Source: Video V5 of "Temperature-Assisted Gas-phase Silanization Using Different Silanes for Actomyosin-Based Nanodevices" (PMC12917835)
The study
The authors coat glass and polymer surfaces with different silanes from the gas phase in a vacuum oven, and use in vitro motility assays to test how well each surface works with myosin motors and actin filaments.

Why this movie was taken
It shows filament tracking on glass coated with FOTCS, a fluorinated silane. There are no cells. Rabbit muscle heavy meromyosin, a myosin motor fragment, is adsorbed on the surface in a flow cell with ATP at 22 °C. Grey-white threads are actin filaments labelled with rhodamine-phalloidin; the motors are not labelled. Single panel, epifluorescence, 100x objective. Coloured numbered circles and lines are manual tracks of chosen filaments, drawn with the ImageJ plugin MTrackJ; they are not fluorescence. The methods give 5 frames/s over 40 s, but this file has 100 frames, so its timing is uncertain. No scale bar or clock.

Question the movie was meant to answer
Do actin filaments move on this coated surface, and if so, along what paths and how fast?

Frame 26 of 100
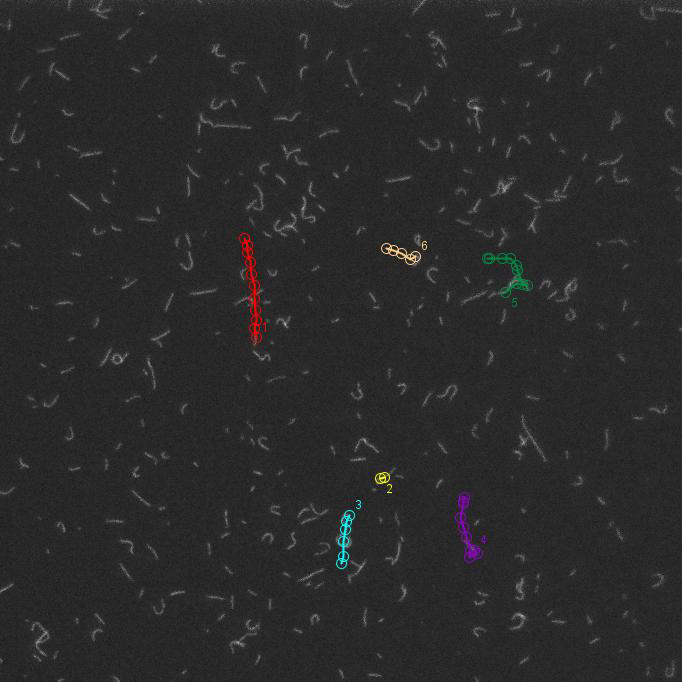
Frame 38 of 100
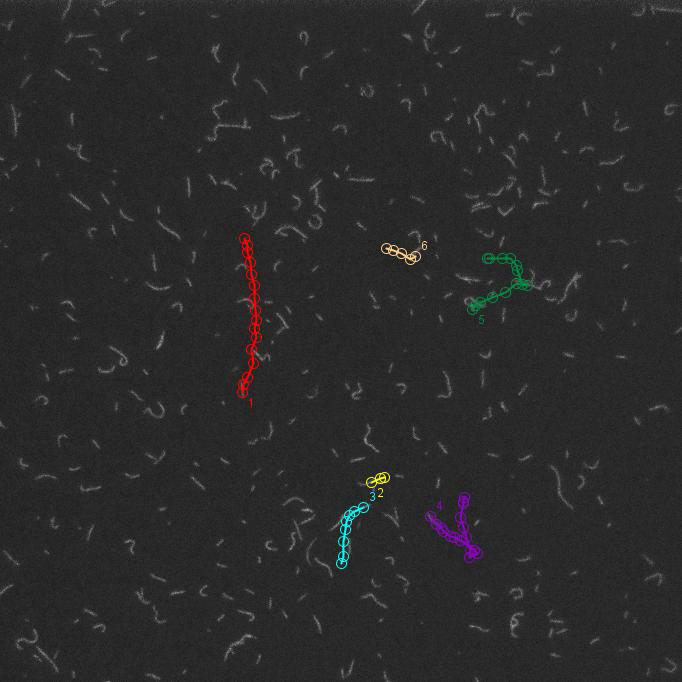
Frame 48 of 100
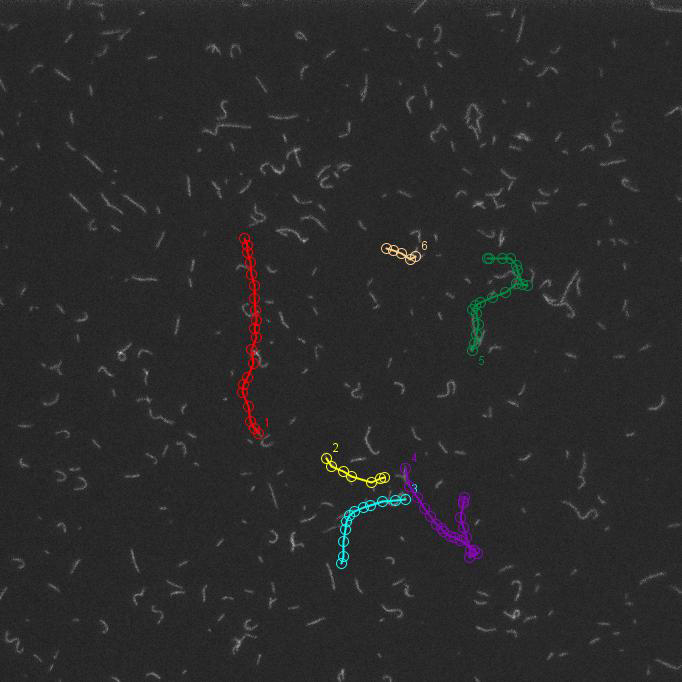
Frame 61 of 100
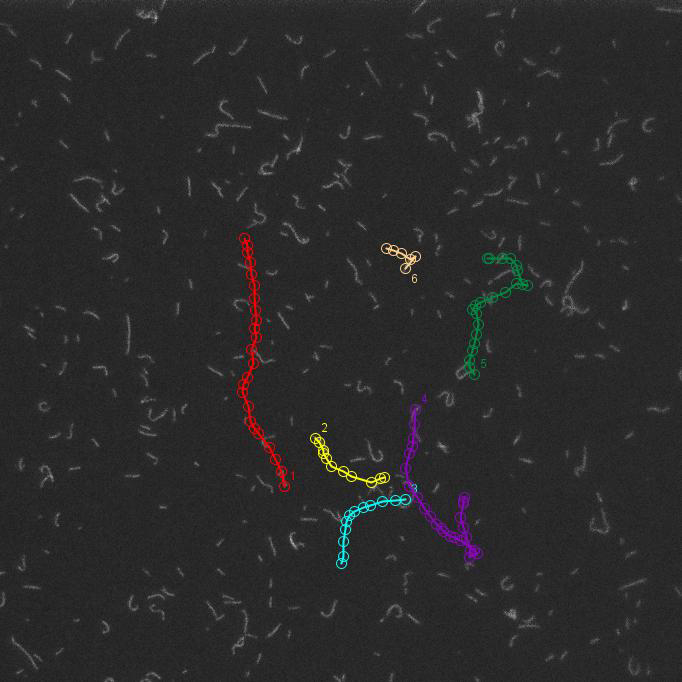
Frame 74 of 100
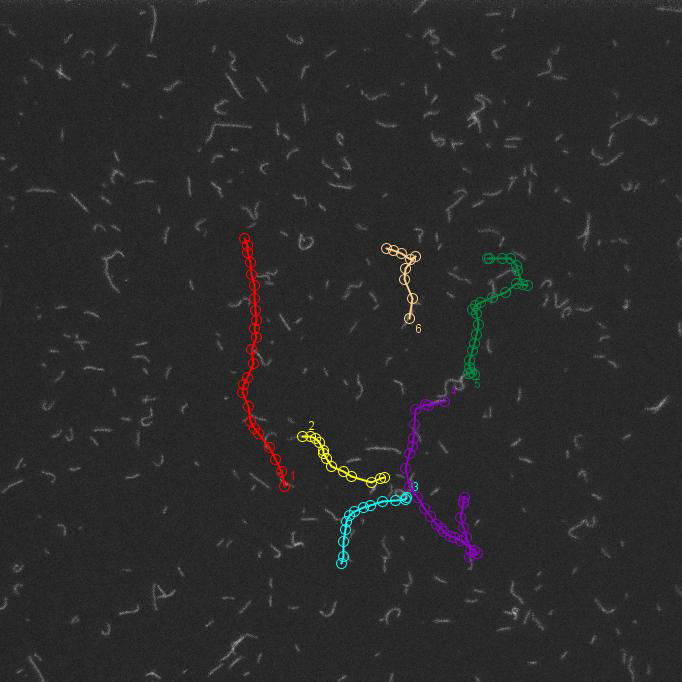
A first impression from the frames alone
Turns occur where filaments are slow, so speed and path curvature seem linked. Seen: marker positions bunch at the bends and spread out on straight runs. Filament 3 turns while creeping (about frames 15-37) and then runs almost straight. Filament 2 bends during its slow phase (about 49-71). Filament 4 makes its sharp turn around 63-71 while stepping slowly. Filament 6 turns during its pause near 80-85. Even filament 1, which the notes call steady, shows closer marks at its two bends (near 35-38 and 46-49). Established: heading is set by which head catches the fluctuating leading tip, and tip search depends on motor spacing. Inference: a slowed tip has more time, or more free length under compression, to swing before the next head fixes it. Turning would then be partly a readout of local tethering rather than independent noise. The notes link turns to full stalls, and this extends the link to graded slowing.

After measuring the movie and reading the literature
Gliding actin turns more where the front slows
Actin filaments gliding over myosin turn more where they move slowly, and in about half of the sharp turns counted (70 of 140) the front end had briefly stopped while the back kept moving, which was rare on straight stretches.

Tests that could not be run come first: no movie varies motor density and the motors are unlabelled, so what slows a filament, and whether slowing causes turning, is untested. Tests that went against the finding: the hand-made markers the reader relied on do not show it. Clicks are unevenly spaced in time and only one of four measurable tracks reaches p 0.05, where click error alone gives about -0.2.

Filaments without markers do show a link. I tracked both ends of 183 moving filaments and measured turning per equal length of path. The slowest fifth of tail steps turns by a median 26 degrees, the fastest by 10. About 40% of that correlation comes from geometry and jitter; the rest exceeds a null that keeps every path and shifts its speeds. The excess repeats in two of three trackable movies. For the head it fades at steps of 8 to 12 px.

What happens at sharp turns? In 70 of 140 (26/35 here, 39/93 in si_002, 5/12 in si_004) the head had stalled while the tail moved on; near gentle steps this was 146 of 1329. Comparing within the same filament, it was commoner at sharp turns in 41 of 75 tracks and rarer in 6. Image strips show the front held, the body bowing and the filament leaving in a new direction. But half of the sharp turns lack this, 51 of 140 lack any scored slowing, and the whole filament slows at 43. The tail later crosses the spot at a median 0.99 of normal in the 66 of 87 events where this could be measured, so lasting bad patches are not the main cause.

The reader's graded version is neither shown nor excluded. Above half speed, the head still turns more when slower in the main movie and si_002 beyond the null, but not resolvably in the other two; without bent filaments it holds only here. Contact between filaments was not raised (1/38 vs 23/571), a weak test because touching filaments were dropped.

The paper shows these tracks as example paths and reports only velocity and motile fraction (Figs 5, 7, S4). Stuck tips and buckling are described for gliding microtubules and modelled for actin, citing 1995 experiments, one of which I could not open. The mechanism is therefore known in kind; what remains new is a count for actin on heavy meromyosin.

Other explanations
(a) Graded slowing lets the tip swing (the reader's inference), about 0.25 as an added contribution. For: with head speed above half, the link still exceeds the null in main (-0.158 vs -0.049 +/- 0.039) and si_002 (-0.124 vs -0.034 +/- 0.035); this counts against a pure arrest account. Against: not resolved in si_003 (-0.081 vs -0.045 +/- 0.077) or si_004 (-0.094 vs 0.012 +/- 0.109); after also removing bent filaments it stays in main (-0.166, p 0.003) but not clearly in si_002 (-0.050, p 0.12; shuffle null only).
(b) Geometry and jitter: about 40% of the tail correlation and about half of P(turn|slow) in main (0.114 of 0.23; si_002 0.212 of 0.36, 40/111). Enough alone for the manual tracks.
(c) Poor patches slowing all that passes, about 0.15. Against: tail passes at 0.99 (66 of 87 events). For: its lower quartile is lower, and 21 events lost their tail.
(d) Contact with another filament, about 0.1. Separate filament within 8 px of the head: 1/38 big vs 23/571 small; within 4 px 0/38 and 0/571. This test is weak because touching filaments merge and are dropped.
(e) Short, wobbly filaments: reduced by within-track statistics.
(f) Independent heading noise: can account for most gentle wander; not for the excess.

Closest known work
NEAREST, passages read: PMC9719553, microtubules on kinesin: stuck tip with moving body, buckling, blamed on defective motors or dust; smooth gliding has tip-fluctuation curvature, pinned filaments high curvature. Same separation; different filament and motor, and about breakage, not turning against speed.
PMC12056559 (passages read): simulated actin on myosin pinned at one end buckles, spirals, beats; says defects or inactive motors pin filaments, citing Bourdieu 1995 and Winkelmann 1995. Permanent pinning, no turn-speed count.
PMC8866476 (passages read): tip fluctuation until next motor binds sets the path; no speed link in passages read.
PMC6494787 dead HMM heads and random direction updates; PMC5524339 strongly bound myosin makes motion intermittent; neither treats turning in passages read.
PMC1282154 (Winkelmann 1995): not in the open collection, so unread; it could contain this.
Left as new: only the counts of turning against head and tail speed for actin on HMM.

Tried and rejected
My first draft said sharp turns mostly occur when the head is slow, about 20 times likelier: withdrawn. The head was slow at 30/38, 40/93 and 4/12 big turns (main, si_002, si_004), and the null alone gives a fourfold ratio in main. It also said graded slowing was absent elsewhere: withdrawn, since si_002 keeps it above half speed. Manual markers as evidence: rejected. Centroid tracking: largest r (-0.307) but a bent filament's centroid cuts corners. Median straightness around turns: flat, 0.98-0.99. Head path at 8 and 12 px: no secure link. Tail speed <0.3 at head turns: 0.05 vs 0.01 (p 0.0003), so the tail is not wholly unaffected. si_005 untrackable. Scripts failed in checks. Eight searches returned no paper whose title or opening plots turning against speed; open titles and abstracts only.

